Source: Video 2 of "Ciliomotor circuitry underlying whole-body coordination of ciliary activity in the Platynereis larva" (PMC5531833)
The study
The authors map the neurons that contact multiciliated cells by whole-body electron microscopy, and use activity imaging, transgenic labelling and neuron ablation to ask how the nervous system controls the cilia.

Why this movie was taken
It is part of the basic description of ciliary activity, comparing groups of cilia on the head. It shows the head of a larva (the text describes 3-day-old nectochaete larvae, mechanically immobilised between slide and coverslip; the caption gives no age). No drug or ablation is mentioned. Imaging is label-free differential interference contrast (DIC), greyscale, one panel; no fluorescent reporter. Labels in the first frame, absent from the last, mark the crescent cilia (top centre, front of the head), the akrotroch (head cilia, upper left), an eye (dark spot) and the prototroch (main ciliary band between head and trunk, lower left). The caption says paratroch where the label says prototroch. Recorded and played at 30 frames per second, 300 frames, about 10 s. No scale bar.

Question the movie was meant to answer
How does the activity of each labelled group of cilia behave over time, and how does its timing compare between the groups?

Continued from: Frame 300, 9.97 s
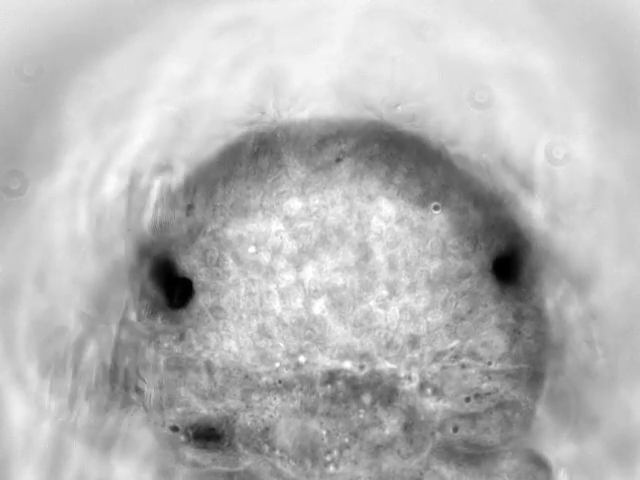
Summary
The larval head carries separate sets of multiciliated cells whose dynein-driven cilia are switched between arrest and beating. For the first 5 s the prototroch and akrotroch are mostly arrested, with cilia lying forward along the head in ordered bundles. Brief twitches interrupt this (near 0.85, 1.1, 1.75, 2.1, 3.3 and 3.8 s), most shared by separate cells on both sides; larger single strokes follow near 4.3, 4.6 and 5.15 s. The bands then pause at 5.27-5.43 s, beat from about 5.5 to 6.24 s, pause together at 6.27-6.43 s, and beat without a break until the end at 9.97 s. The crescent cilia do the reverse: they beat continually during the long arrest, slow during the runs, regain full pace in the 6.27-6.43 s pause, and are largely held at 7.5-8.1 s and again from about 9.1 s. Other work indicates that in this larva cholinergic ciliomotor neurons are active during arrests and serotonergic ones during beating (PMC7017327); this movie shows only the cilia.

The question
The prototroch and akrotroch alternate between arrest and beating and switch together, on both sides of the head, usually within one or two images (30-70 ms). The prototroch on the single-eye flank twitches more during the long arrest but stops and starts with the others around the 6.27-6.43 s pause. The crescent cilia show broadly opposite timing: relative to the first 5 s, the two tufts move at about 60-70% in the early part of the last run, and at about 30 and 45% at 7.5-8.1 s, while the bands run at full strength. This fits the alternation of crescent and body cilia described elsewhere (PMC5498132). The opposition is not strict here: the crescent keeps moving through single strokes and the 0.7 s run, takes about a second to stop in the long run, and makes short bouts of movement within it.

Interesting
1. In the launches near 5.15, 5.55 and 6.5 s the akrotroch reached outward about 30-60 ms before the prototroch beside the paired eye spots, although both began to stir at nearly the same time. The prototroch stroke may simply take longer to develop, or its cells may leave arrest more slowly. Confidence is moderate for the lag and low for its cause. High-speed recording of many launches, with one band ablated to remove its flow, would separate these.

2. Arrest gives way gradually: partial twitches, then single shared strokes about every 0.3-0.5 s, then runs of 0.7 s and more than 3.4 s. The cholinergic arrest signal may weaken or become pulsed as a serotonergic phase begins. Confidence is high for the sequence and low for the cause. Fast calcium imaging of cholinergic and serotonergic ciliomotor neurons together with the cilia would test it.

3. The crescent stopped about a second after the bands began their long run and did not stop in the shorter run. Its switch may be slow, so that only sustained release of the bands silences it; the two tufts also left the hold at different times. Confidence is moderate, since one long run was recorded and some cilia may leave focus. Longer recordings over many cycles, then ablation of the Loop neurons that contact the crescent cell, would test whether the same neurons drive both states.

